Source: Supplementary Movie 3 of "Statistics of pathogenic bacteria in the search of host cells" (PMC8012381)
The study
The authors film Salmonella enterica serovar Typhimurium close to a surface, with and without human T84 colonic epithelial cells, track single bacteria, and combine the tracks with mathematical modelling to characterise how the bacteria move and search for host cells.

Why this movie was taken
It is one of a set of example movies of bacteria near a surface, each highlighting one bacterium. It belongs to the experiments without host cells: wild-type strain SL1344 in DMEM medium at 37 °C, focused at the bottom glass coverslip under about 4 mm of liquid. Single panel, phase contrast, 40x; there is no fluorescent marker, and bacteria appear as dark rods on grey. The white circle and white line are overlays marking the highlighted bacterium and its track. Recordings in the paper were made at 35 frames per second (about 0.03 s between frames) with a field of about 224 x 167 µm; whether this file keeps every recorded frame is not stated. No clock or scale bar is visible in the first and last frames.

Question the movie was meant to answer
What path does the highlighted bacterium follow near the surface, and how does its direction of motion change over time?

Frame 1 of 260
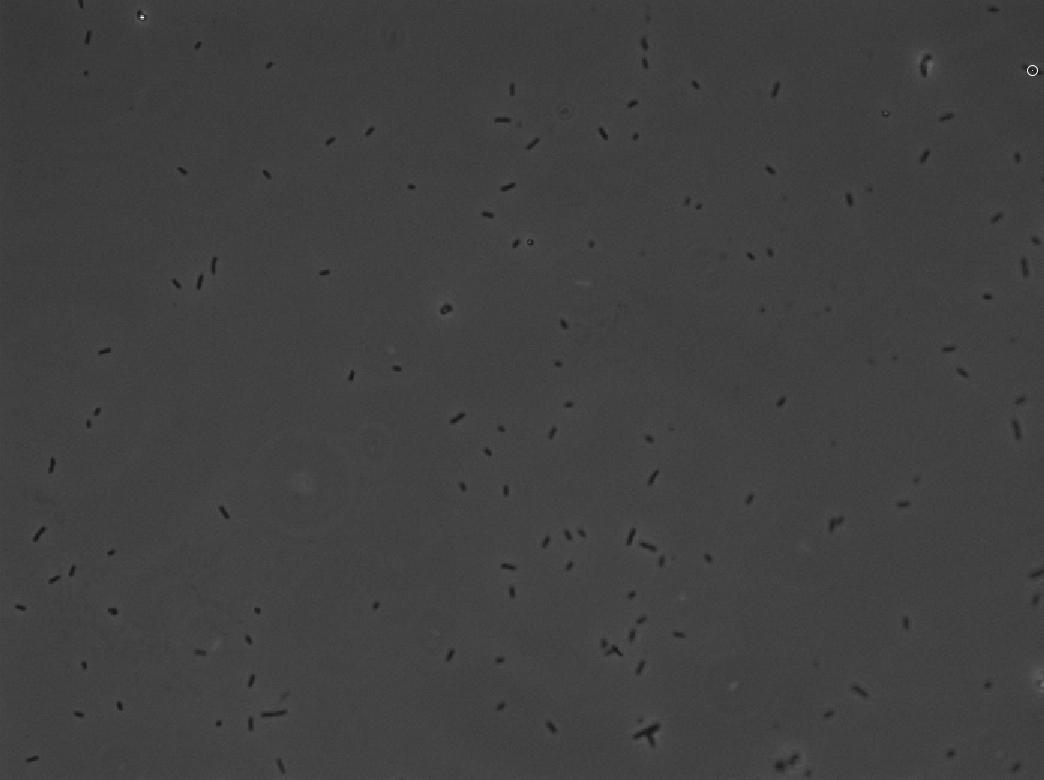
These are wild-type *Salmonella* Typhimurium cells just above bare glass, with no host cells to find. Each rod normally carries several flagella around its body, turned by rotary motors powered by the proton-motive force. When the motors turn counterclockwise, the filaments bundle and push the cell forward; when some switch clockwise, under control of phosphorylated CheY, the bundle loosens and the cell can reorient. Close to a wall, swimmers tend to be held there hydrodynamically, and the counter-rotation of body and bundle bends their runs into arcs, as shown in other work on *E. coli* and *Salmonella*. The experiment asks how one cell's heading changes under these influences, and so how it would scan a surface for targets.

Over a hundred bacteria are present, mostly separate rods about 2–4 µm long, so most should have room to swim without constant collisions. Crisp, dark cells lie near the focal plane at the glass; faint, blurred ones are probably at other heights, and dot-like ones may be tilted on end. A few longer rods may be nearing division, and several cells touch in small clumps. The circled bacterium sits at the field's margin with no track yet. A single frame cannot separate swimmers from cells stuck to the glass.

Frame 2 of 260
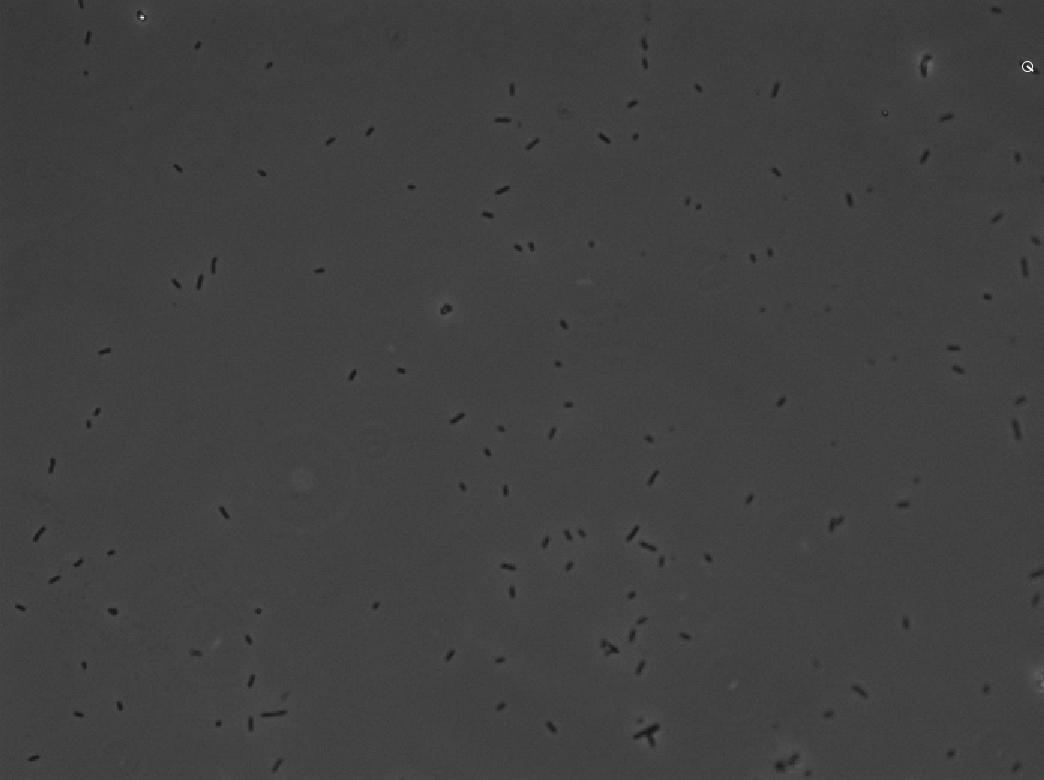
The highlighted *Salmonella* is swimming: it moved about 1.3 µm inward from the field margin, leaving the first short segment of its track. If the file keeps all 35 frames per second, that is roughly 45 µm/s, far more than thermal jitter and plausible for a rod pushed by a flagellar bundle. One step gives a heading but says nothing yet about curvature or turning.

The comparison now separates two groups. A minority of rods advanced about a micrometre or more, many roughly along their long axes and in different directions, so they propel themselves rather than drift with flow. Most kept their position and angle, and are probably stuck to the glass or not swimming. A few changed angle sharply: one rod at the lower left rotated by tens of degrees while moving about 2 µm, and another near the bottom edge swung round with little displacement. The first may be a turning swimmer and the second a cell pivoting on an attached pole or tumbling; one interval cannot decide.

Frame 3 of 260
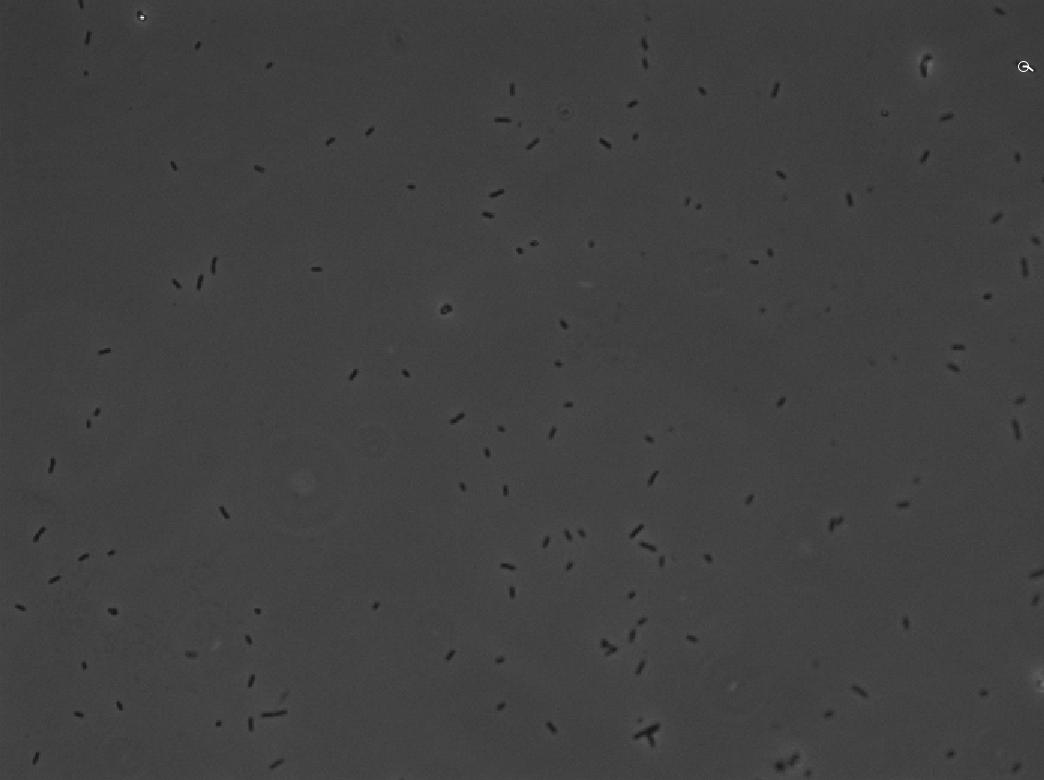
The highlighted *Salmonella* keeps swimming inward, covering about 0.9 µm this step, or roughly 30 µm/s if every recorded frame is kept. Continued progress in a broadly similar direction fits a flagellar bundle still pushing. Its short track bends slightly, but a one-pixel error over so small a step could produce that bend, as could the cell wobbling as its body counter-rotates against the bundle, so it is not yet evidence of a surface-induced arc or a tumble.

Other free swimmers also advance by about 1–1.7 µm in different directions, again arguing against bulk flow. Some change body angle more than their short displacement would suggest, probably through wobble or real steering. Two rods near the bottom edge swing by tens of degrees with their centres almost in place, consistent with motor-driven pivoting on a tether, although a tumble remains possible. Most cells in the central group stay fixed in position and angle, strengthening the case that they are adhered to the glass.

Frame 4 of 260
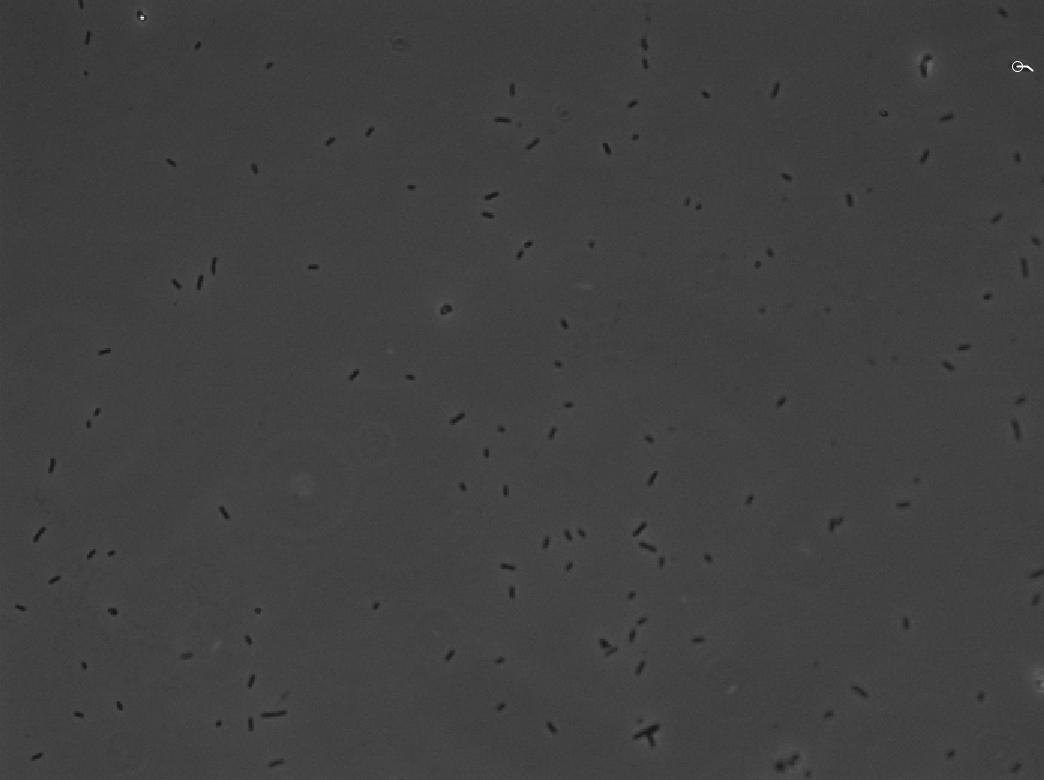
The highlighted *Salmonella* is still running, its flagellar bundle carrying it about 1.3 µm farther inward (about 45 µm/s if every recorded frame is kept). Its heading has levelled by roughly 25–30° from the start of the track, with no stop or reversal. This gradual bend could be the start of a wall-induced arc, but the steps span only a few pixels, so wobble or tracking error could still produce it.

Neighbouring swimmers show how far body angle and travel can diverge. Two rods near the centre moved about 1 µm almost along their long axes, whereas several others swung by about 30–50° while moving a similar distance. One short, dot-like cell became a clear rod, probably by tilting flatter toward the glass. Such swings could be body wobble around an off-axis bundle; in related bacteria the body counter-rotates at tens of hertz, which this frame rate would sample poorly. Tumbles remain possible. A rod near the lower left corner swung almost in place, consistent with tethered pivoting.

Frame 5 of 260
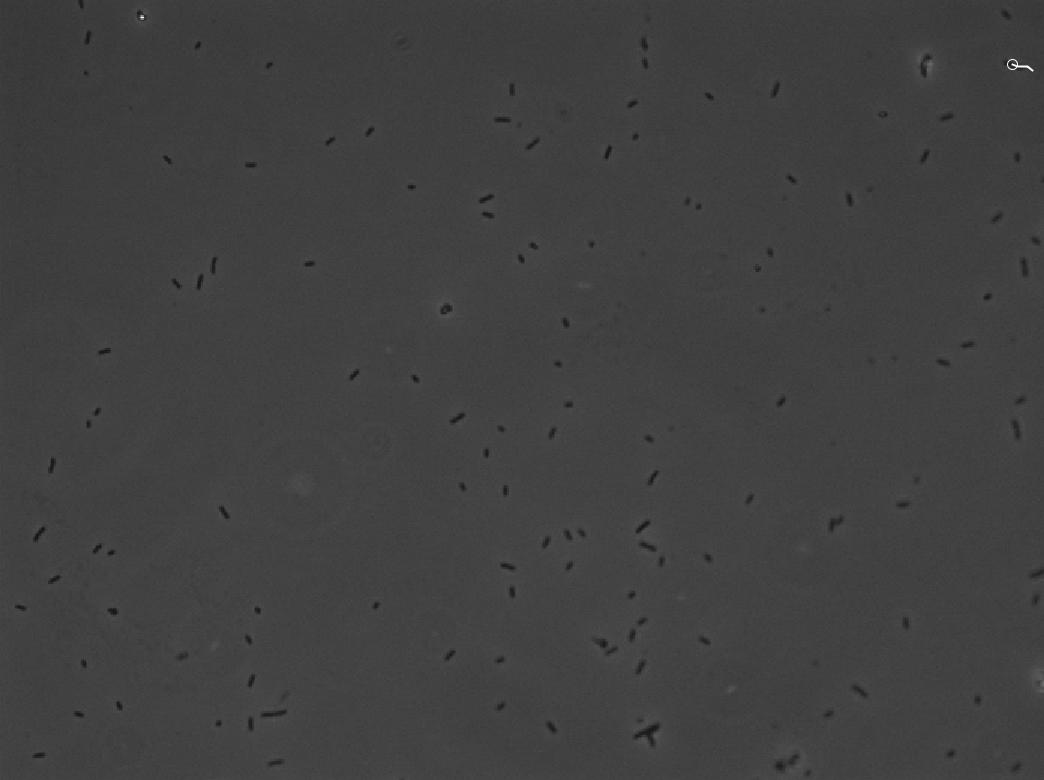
The highlighted *Salmonella* is still in the same run, its flagellar bundle driving it another 1.2 µm or so inward (about 40 µm/s if every recorded frame is kept). The earlier levelling of its heading has not continued: this step tips back slightly the other way. The difference is only about a pixel or two, so a roughly straight run with wobble or tracking error now fits at least as well as the start of a wall-induced arc.

Two neighbouring swimmers near the right side travel about 1 µm or more in opposite directions, which is self-propulsion that bulk flow could not produce. One rod in the upper right advances along its long axis, whereas one in the upper left swings by roughly 70° while moving only about 1 µm. Of two close-lying cells left of centre, only one is travelling. The other has changed angle in every frame, and was a dot in the first, yet its centre has only hovered within about a micrometre of one point. It is probably held to the glass by a flagellum or pole and spun by motors that still turn. Fast body wobble could explain the travelling cells' swings, but tumbles remain possible.

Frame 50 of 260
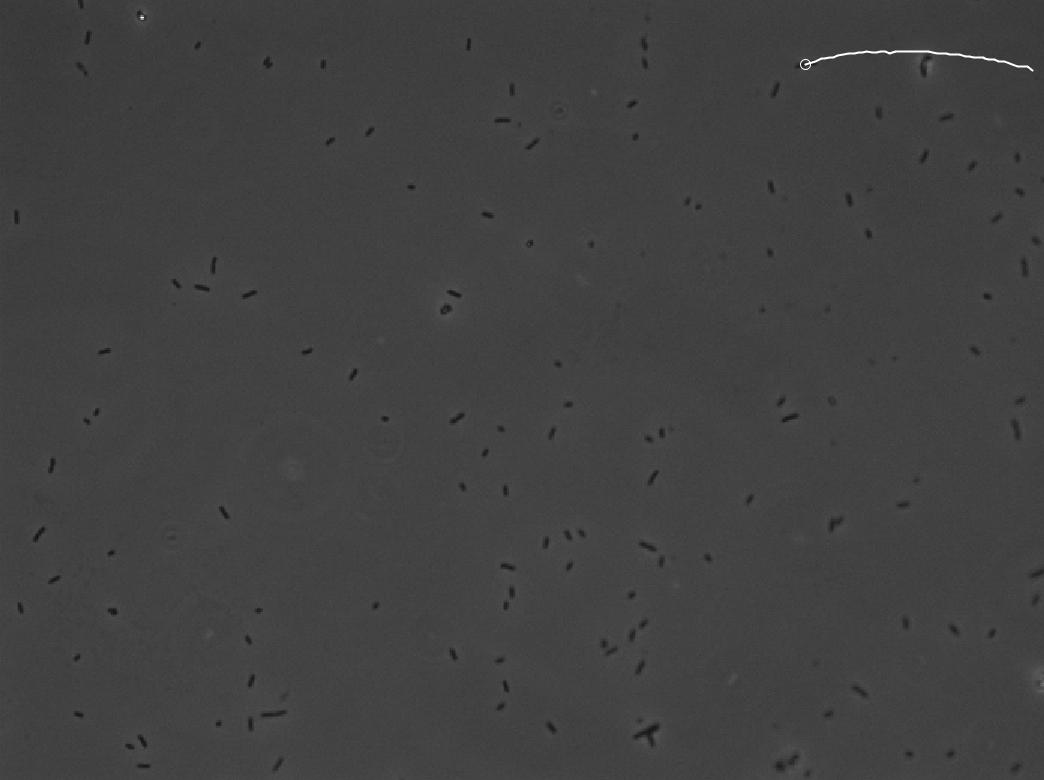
The highlighted *Salmonella* has kept up one long run: its flagellar motors have driven it about 45 µm since the last note, averaging about 1 µm per frame (roughly 35 µm/s if every recorded frame is kept), with no visible stop, reversal or sharp turn. The path bends smoothly to the cell's left by about 30°, giving a radius near 80 µm. Wall drag on a counter-rotating body and bundle bends runs steadily, but on one surface it should bend most cells the same way, and here the neighbours go the other way: of 23 other swimmers followed over this interval, 17 curved right and only 4 left, none by more than about 12°. The prevailing wall effect in this field is therefore rightward, and the highlighted cell runs against it. Rotational Brownian motion could probably turn a cell this much in about 1.3 s; an uneven bundle or a different distance from the glass could also contribute. Tiny kinks along the arc are probably wobble or tracking error.

The run passed within about 3 µm of a stationary cell without a clear deflection. Elsewhere, many rods remain exactly in place, supporting adhesion, while swimmers have redistributed around them; left of the centre, the travelling member of the close pair has gone while its partner still turns on the spot.

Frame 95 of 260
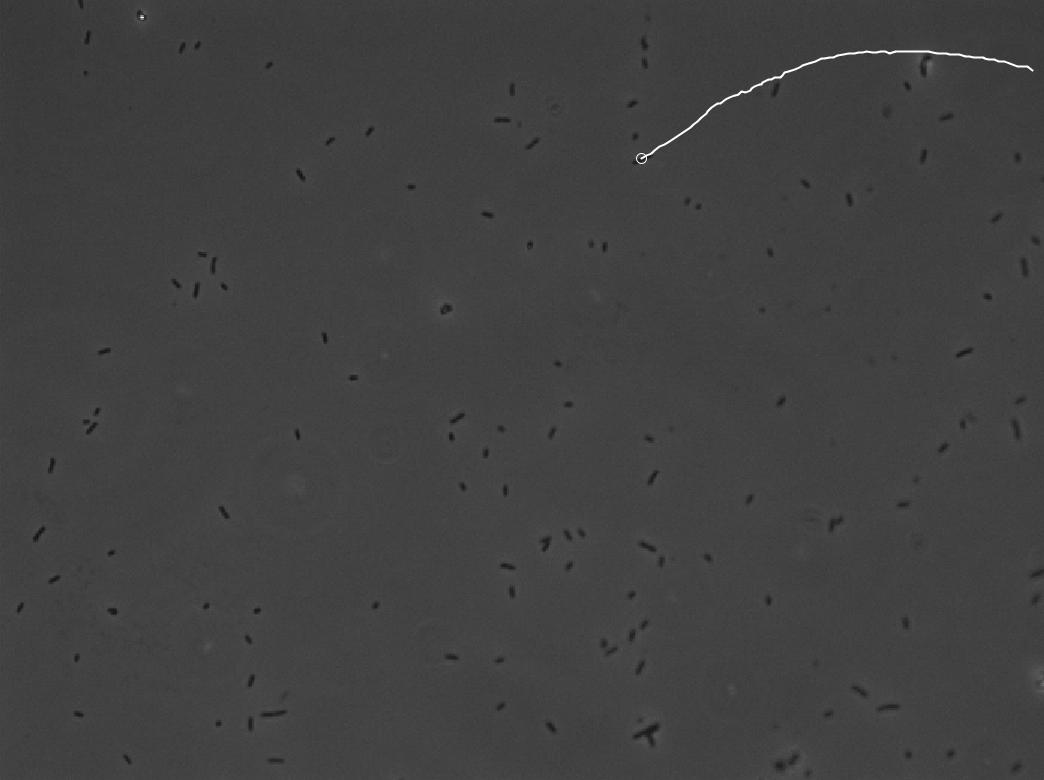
The highlighted *Salmonella* is still swimming without a visible stop or reversal, but its speed and steering have become less regular. Its flagella carried it about 41 µm farther, yet unevenly: it slowed to about 0.8 µm per frame (roughly 29 µm/s if every recorded frame is kept) while it skimmed a stationary rod and for some time after, then picked up to about 1.1 µm per frame. Its heading held nearly constant through the slow stretch, swung left by about 20°, then eased back by around 10°, ending only about 10–15° left of its earlier course. Extra drag or brief contact beside the rod may explain the slowing, though it outlasted the pass; a brief partial bundle disturbance would look similar. No clear tumble appears.

The rod stayed put, and small kinks occur along the path both beside it and farther on, so contact is not their sole cause. The cell's slight left drift still runs against its neighbours: of 24 other swimmers followed here, 16 curved right and 3 left. That again argues that the prevailing wall drag is not what turns this cell left. Elsewhere, swimmers have left stationary neighbours behind, showing that close pairs are often chance encounters.

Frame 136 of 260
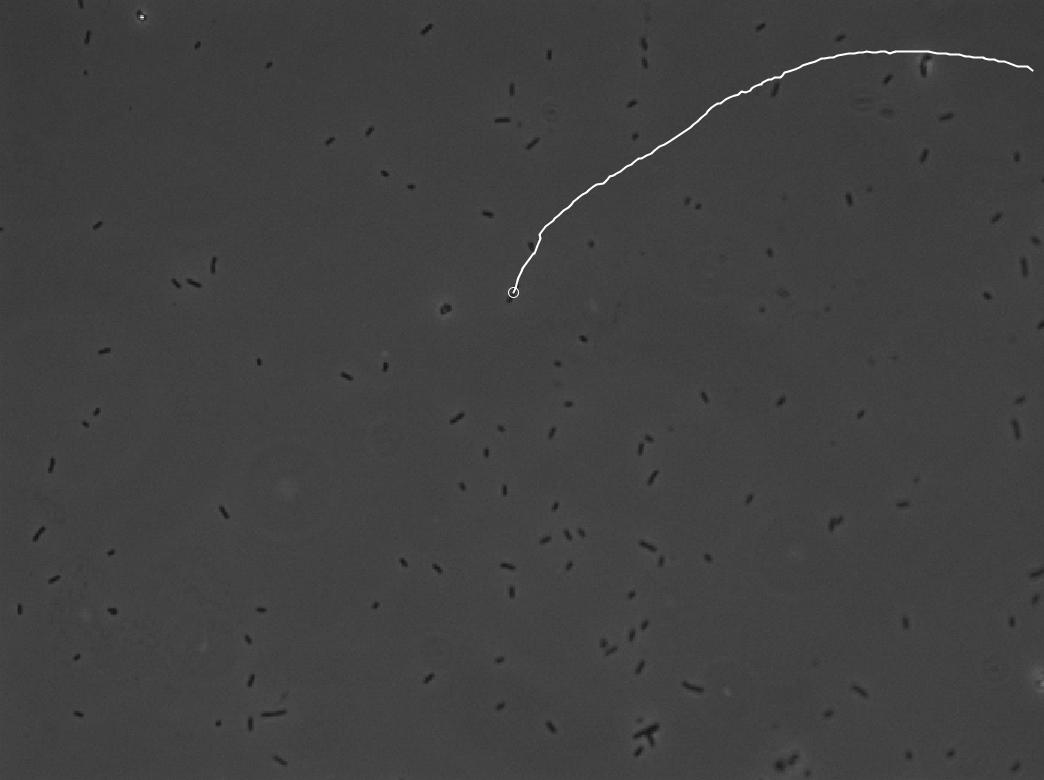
The highlighted *Salmonella* is still swimming, and for the first time its course changes abruptly beside another cell. Its flagella carried it about 41 µm, or 1 µm per frame (roughly 35 µm/s if every recorded frame is kept). It first bent gently left by about 10°, on a heading almost straight at a bacterium held in place. As its leading pole met that cell, the track swung left by about 30°, skirted the obstacle, eased back by about 15°, then curved left again. Steric contact or hydrodynamic deflection is the likeliest cause, while a brief clockwise motor switch that partly loosened the bundle would look similar. Swimming was not visibly interrupted, so the bundle was probably not lost for long.

The obstacle is fixed but not inert. Before, during and after the encounter it changes within single frames between a dot and a rod tilted one way or the other, with a cycle near three frames (about 12 turns per second if every frame is kept, faster if undersampled). It is probably tethered by a flagellum or pole and spun by its own motors, so stirred fluid could have added to the deflection. The net turn, about 35° left, owes much to this encounter, because most other swimmers followed here still curve right. Elsewhere, several members of apparent clusters have swum off, while a rod near the lower left corner has only rotated in place, supporting a tether.

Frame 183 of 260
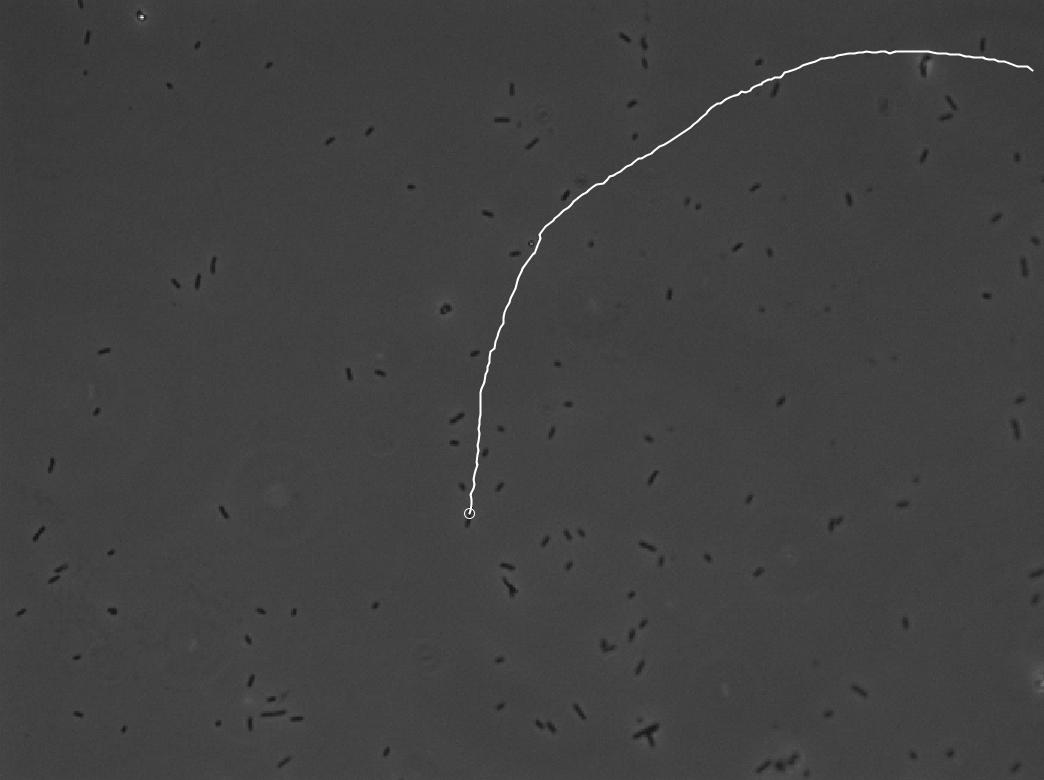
The highlighted *Salmonella* has kept up its run, its flagella driving it about 48 µm (1 µm per frame, or roughly 36 µm/s if every recorded frame is kept) with no visible stop or reversal. Its heading turned another 15–20° left, mostly in the first half, then stayed nearly straight. It threaded between adhered cells about 2 µm either side without sharp deflection, even though the one on its left was itself slowly pivoting in place. Proximity alone therefore does not redirect it; the earlier swerve probably needed its near head-on approach, or coincided with a motor switch.

Its total turn is now about 100° left over some 180 µm, a mean radius near 100 µm. The other swimmers do not share it: of 27 followed here, 19 curved right and 3 left. In related bacteria a plain solid wall imposes one sense of turning, with the opposite sense predicted only where the surface lets fluid slip (PMC4438609), so the shared rightward curve is the better candidate for wall drag. The highlighted cell's left turn is an exception, perhaps from rotational Brownian motion, encounters, an uneven bundle or a different height, which this view does not separate.

The earlier obstacle keeps switching between dot-like and rod-like from frame to frame in the same place, as a tethered, spinning cell would.

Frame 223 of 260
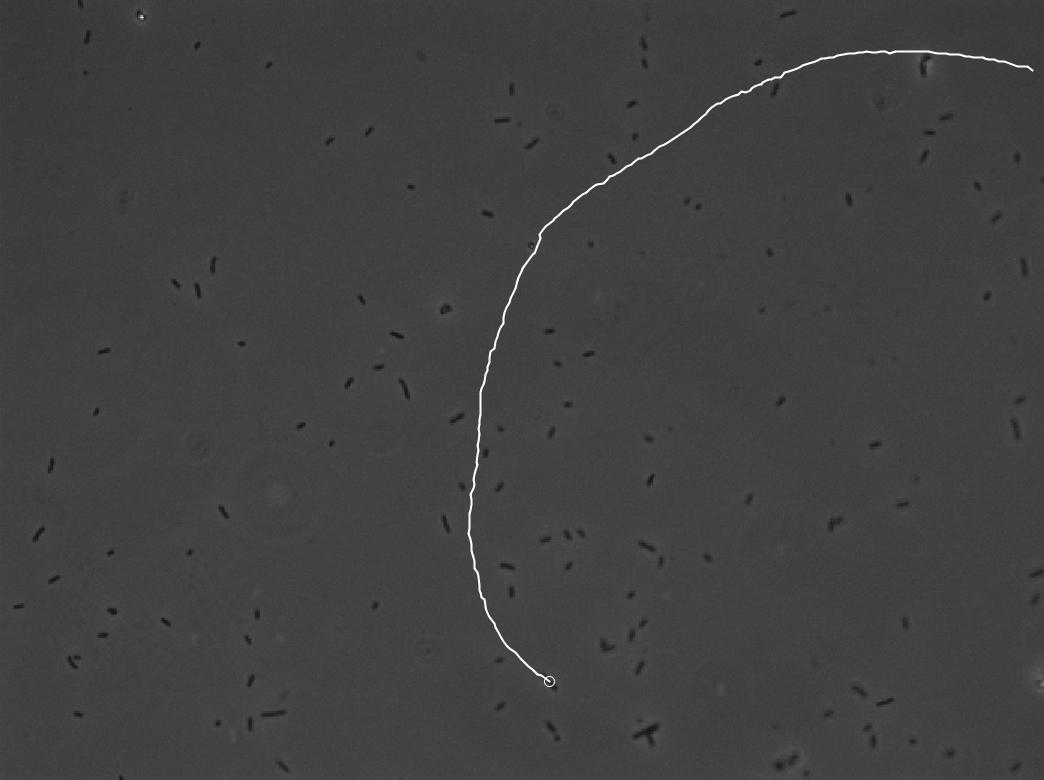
The highlighted *Salmonella* is still running, but its flagella now carry it around a tighter left arc. It covered about 42 µm (just over 1 µm per frame, or roughly 37 µm/s if every recorded frame is kept) and turned about 55–60°, a radius near 40 µm compared with the earlier mean of about 100 µm. The turn is spread along the path without an abrupt corner or lasting loss of speed, so a tumble is unlikely. Partway round, a longer swimmer came from ahead and passed on its left within about 3 µm, travelling the opposite way. Part of the left turn preceded this, but the bend steepened afterwards, so flow from the passing cell may have helped. A stationary rod passed soon after at a similar distance left no kink.

A closer approach to the glass is not a good explanation, because stronger wall drag should bend this cell the way most others bend: 15 of 21 swimmers followed here curved right. With about 155° of leftward turning over 220 µm it is a clear exception, whose cause the view does not report. Two other swimmers behind it swing their bodies back and forth while advancing steadily about 1 µm per frame, which supports wobble, rather than tumbling, for many of the early angle changes.

